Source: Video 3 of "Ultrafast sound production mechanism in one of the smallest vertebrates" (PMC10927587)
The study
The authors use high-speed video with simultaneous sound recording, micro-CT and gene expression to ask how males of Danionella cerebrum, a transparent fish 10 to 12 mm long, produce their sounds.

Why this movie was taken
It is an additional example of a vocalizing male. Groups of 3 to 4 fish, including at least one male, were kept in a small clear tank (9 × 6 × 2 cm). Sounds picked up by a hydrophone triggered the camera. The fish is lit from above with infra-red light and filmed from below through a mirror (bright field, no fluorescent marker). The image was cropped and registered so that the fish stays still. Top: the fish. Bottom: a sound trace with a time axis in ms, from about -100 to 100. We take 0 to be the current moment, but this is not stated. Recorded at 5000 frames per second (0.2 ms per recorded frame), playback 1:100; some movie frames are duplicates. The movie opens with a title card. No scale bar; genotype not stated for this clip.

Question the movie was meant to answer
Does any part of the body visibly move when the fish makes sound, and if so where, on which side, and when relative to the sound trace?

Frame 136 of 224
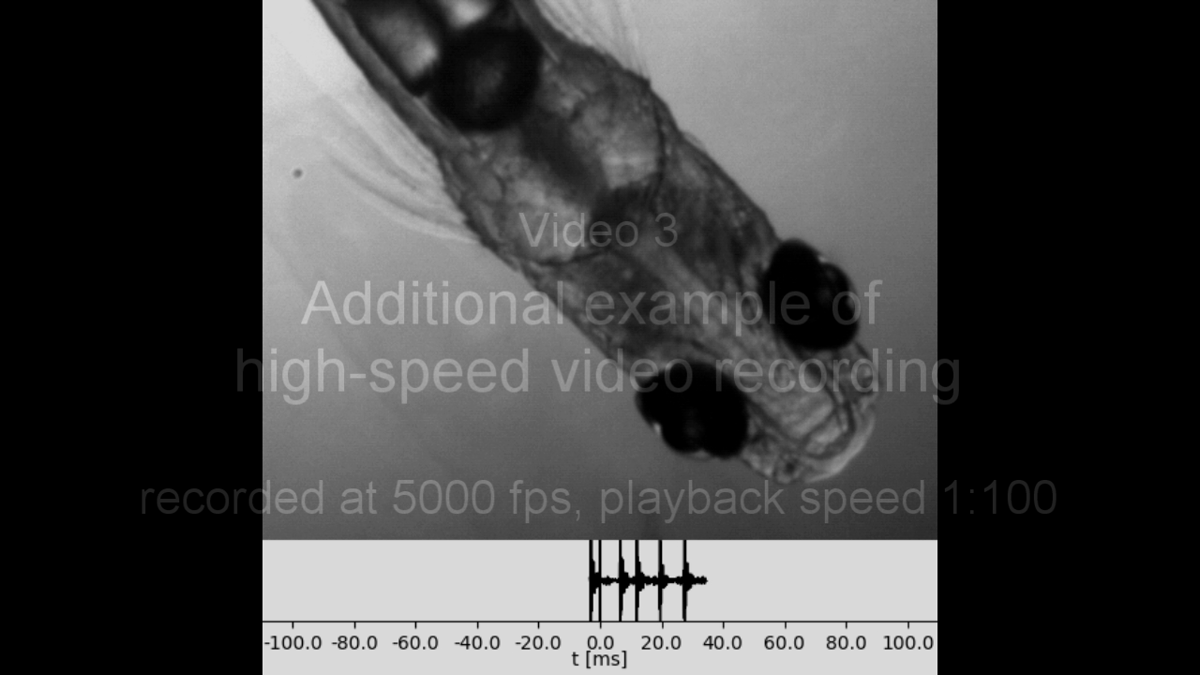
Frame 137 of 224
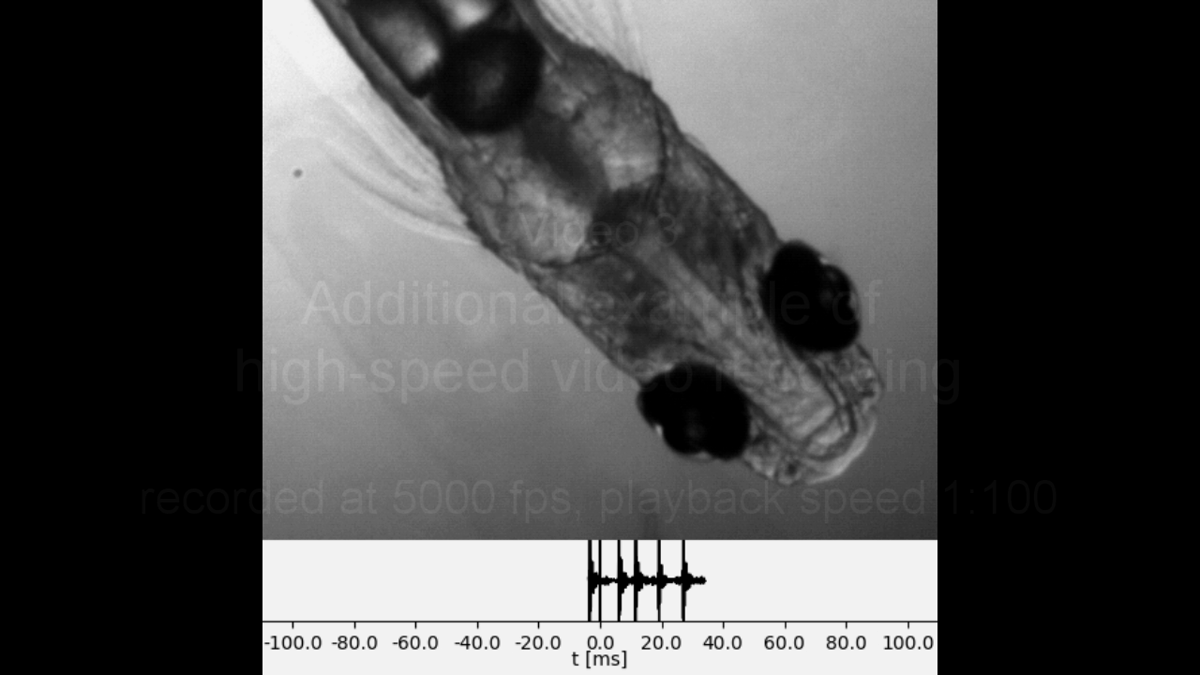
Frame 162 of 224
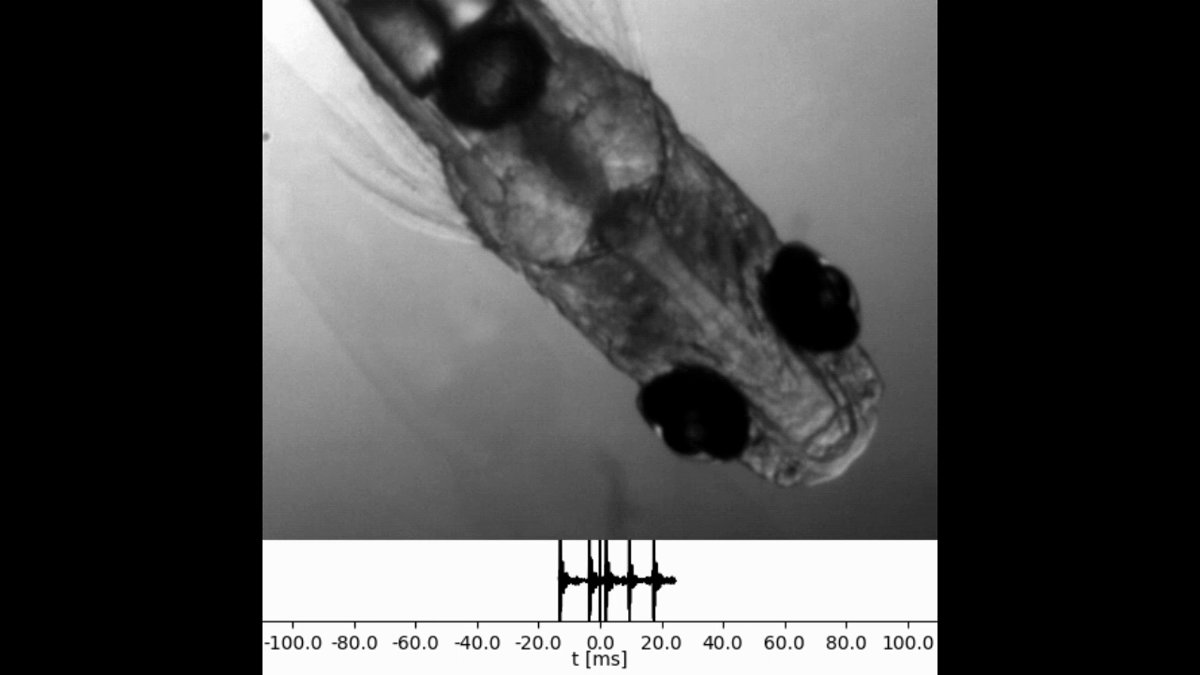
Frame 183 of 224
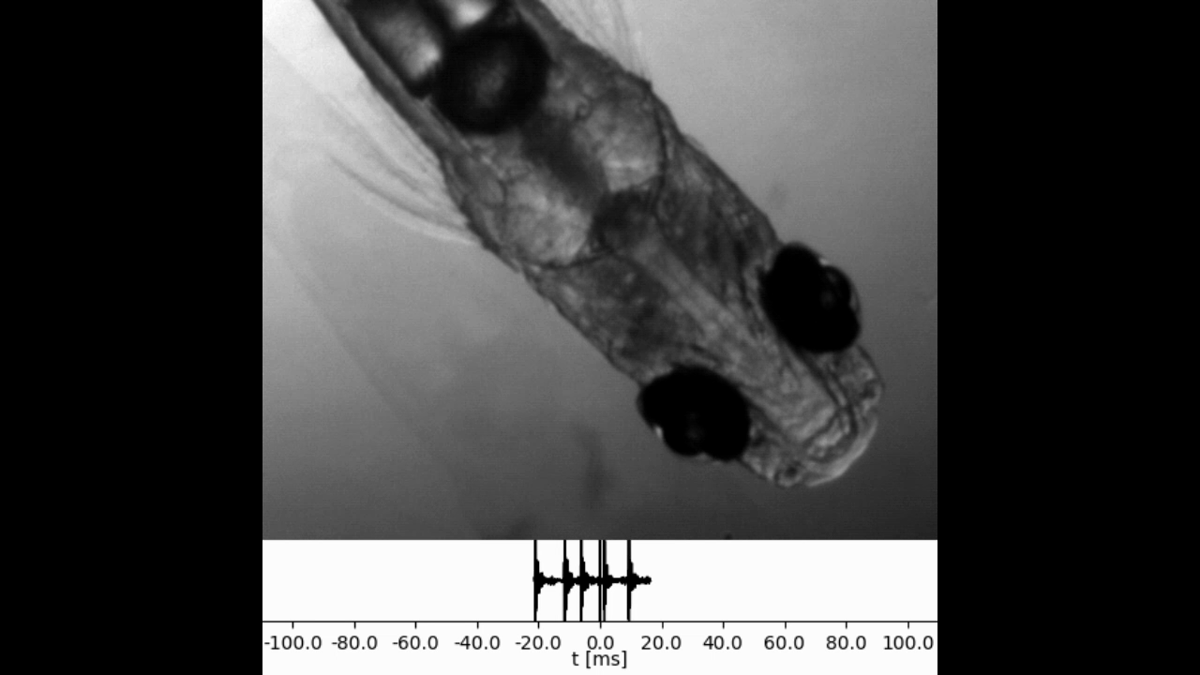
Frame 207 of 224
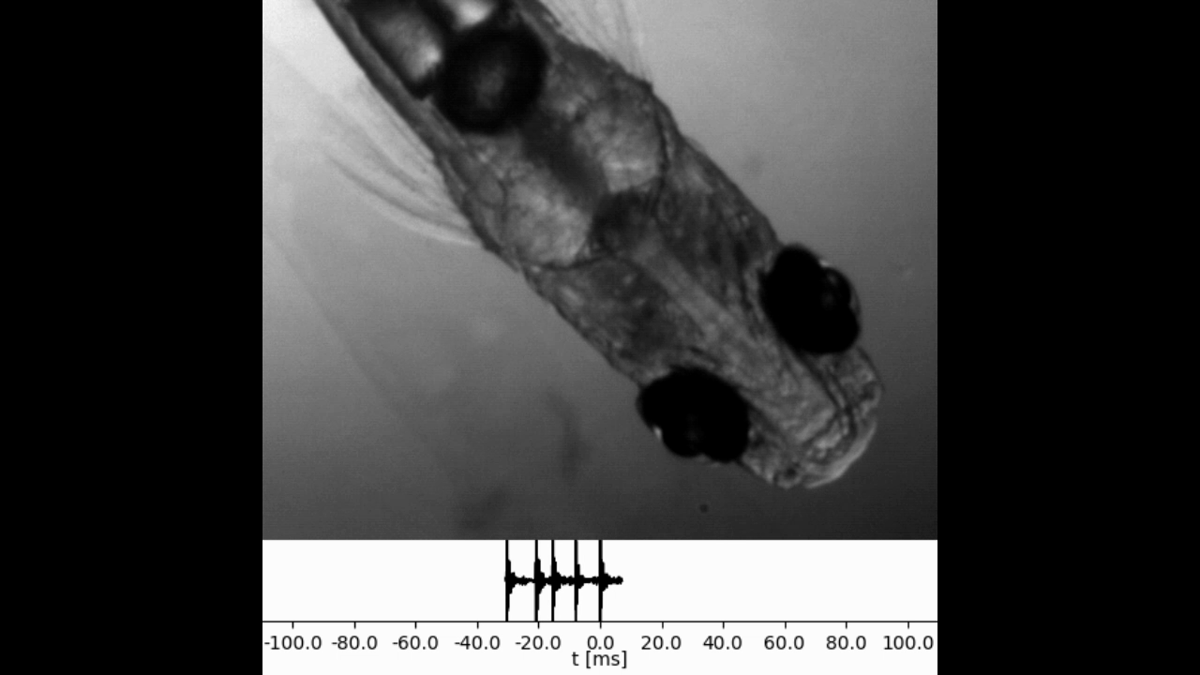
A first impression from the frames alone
Sound goes with a sub-millisecond inward snap, with no visible slow pull on the bladder. Most of each inward movement happens in one movie step (about 0.4 ms) at the pulse, from a margin at or near rest. Direct squeezing by muscle would be expected to build up more gradually. This suggests that energy is stored out of sight, probably by the drumming muscle loading the rib or cartilage, and then released against the bladder. The rib and cartilage are not resolved, so the catapult remains an inference.

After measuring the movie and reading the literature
Swim bladder dents abruptly at each sound pulse
When this tiny fish calls, one front corner of its swim bladder jumps inward, in about 0.4 milliseconds at three of the four pulses that could be measured here, and the source paper already reports such jumps and explains them as a catch-and-release of rib and cartilage.

What could not be tested comes first: none of these movies, as measured here, tests stored energy, a latch or muscle timing. What can be tested is how the bladder margin moves.

In the main movie one front corner of the anterior swim bladder dents at each sound pulse. After alignment, the margin jumps 3.6 to 3.9 px between two consecutive movie frames (0.39 ms) at 3 of 4 resolved pulses: lower-left at frames 153 and 186, upper-right at 167. About 1 px of that is probably jitter, because the opposite margin shifts by that amount too. The fourth pulse is slower, spread over about three steps. Pooled over the four pulses there is no inward drift in the preceding 4.6 ms, although a small ramp in a single pulse could hide in the jitter. The dent stays about 5 ms and then relaxes, also quickly. The observation is confirmed for this fish with one exception.

The wider claim of no slow pull does not hold everywhere. In S5, brightness at the bladder edge creeps for about 3 ms to about a quarter of its full change before each snap (15 averaged events), and part looks like an edge shift. S6 is nearly flat in the average of 8 events, though single-event measures there were less clean. Including ramps and blur, average 10-90 rise times are 2.7-3.0 ms in S5 and 1.3 ms in S6, so my line-scan measures do not themselves show a sub-millisecond snap from start to finish. In the averages relaxation was no slower than compression, unlike the paper's faster recording. S2, S7 and S8 gave no usable count.

The interpretation is that hidden energy is loaded and released against the bladder. It is plausible because superfast muscle works on a scale of milliseconds, and the authors measured under 0.125 ms, saw the rib move before the pulse and a structure inferred to be cartilage hit the bladder. Loading followed by a snap, as in S5, would fit it too. The latch remains a hypothesis in the paper as well, and snap-through of the bladder wall is not excluded.

The source paper contains the observation and the inference, citing this movie. Pearl perch and carapids are known recoil relatives in which muscle stretches the bladder itself. Nothing of the finding remains new. The S5 ramp is a loose end; the main movie also alternates sides and lacks a pooled ramp, so I do not link it to call type.

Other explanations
(1) Muscle pushing the bladder directly, about 3%. For: muscle lies beside the bladder; the fourth pulse and S5 ramp are slower. Against: the paper's speed and its CT, where the sonic muscle is not directly connected to the bladder; muscle limits. No muscle recording exists here, so untested.
(2) Snap-through of the bladder wall under slow squeeze, about 7%. For: the S5 ramp and held plateaus of about 5 ms. Against: the paper sees a structure move to the wall at onset; no pooled margin ramp in the main movie. Wall mechanics untested.
(3) Registration jump, about 1% for the whole effect. For: the opposite margin shifts about 1 px at the same frames. Against: steps are 3 times larger, change sides and persist about 5 ms.
(4) Remaining share: other coupling or sources not distinguished here.
For the S5 ramp alone: rib or muscle shifting over the scan line (about 60%), true slow denting (about 30%), coupling from the other side (about 10%); not separated.

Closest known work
Nearest: PMC10927587 (opened; the source). Same snap, same muscle-speed argument, same stored-tension inference; nothing of the finding is left as new. PMC3251524 (opened at passages): pearl perch, with carapid background. Same: recoil after stretch makes sound. Differs: muscle stretches the bladder itself, with a tendon and smooth-muscle spring. PMC5699865 (opened at passages): muscle speed benchmark only. What is left over is the S5 ramp, an unexplained brightness change.

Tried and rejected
Whole-frame differences: dominated by noise and jitter. Image differences in S2 and a variance map in S7: no clean pulse signal; these are failures of method, not evidence of absence. S8 box before the bladder: the largest peaks (frames 151, 174, 199, 229, 255) occur in the whole image too, probably codec refreshes. Local excess occurs at frame 165 (1.73 against 1.36 whole-image), near the only testable pulse, and at 178 (2.35 against 1.24) about 5 ms later; this fits the paper's cartilage movement but other frames also exceed, so it is only suggestive. Single-event widths and ramps in S5/S6: contaminated by the overlaid sound trace and by timing from the detected sound peak. There, several S6 events also showed apparent ramps (up to 19 grey levels against a step of 48), partly because the bladder edge crosses about 0.3-0.7 ms before the detected peak; this speaks against calling S6 perfectly flat. Replaced by event averages aligned to the bladder edge.

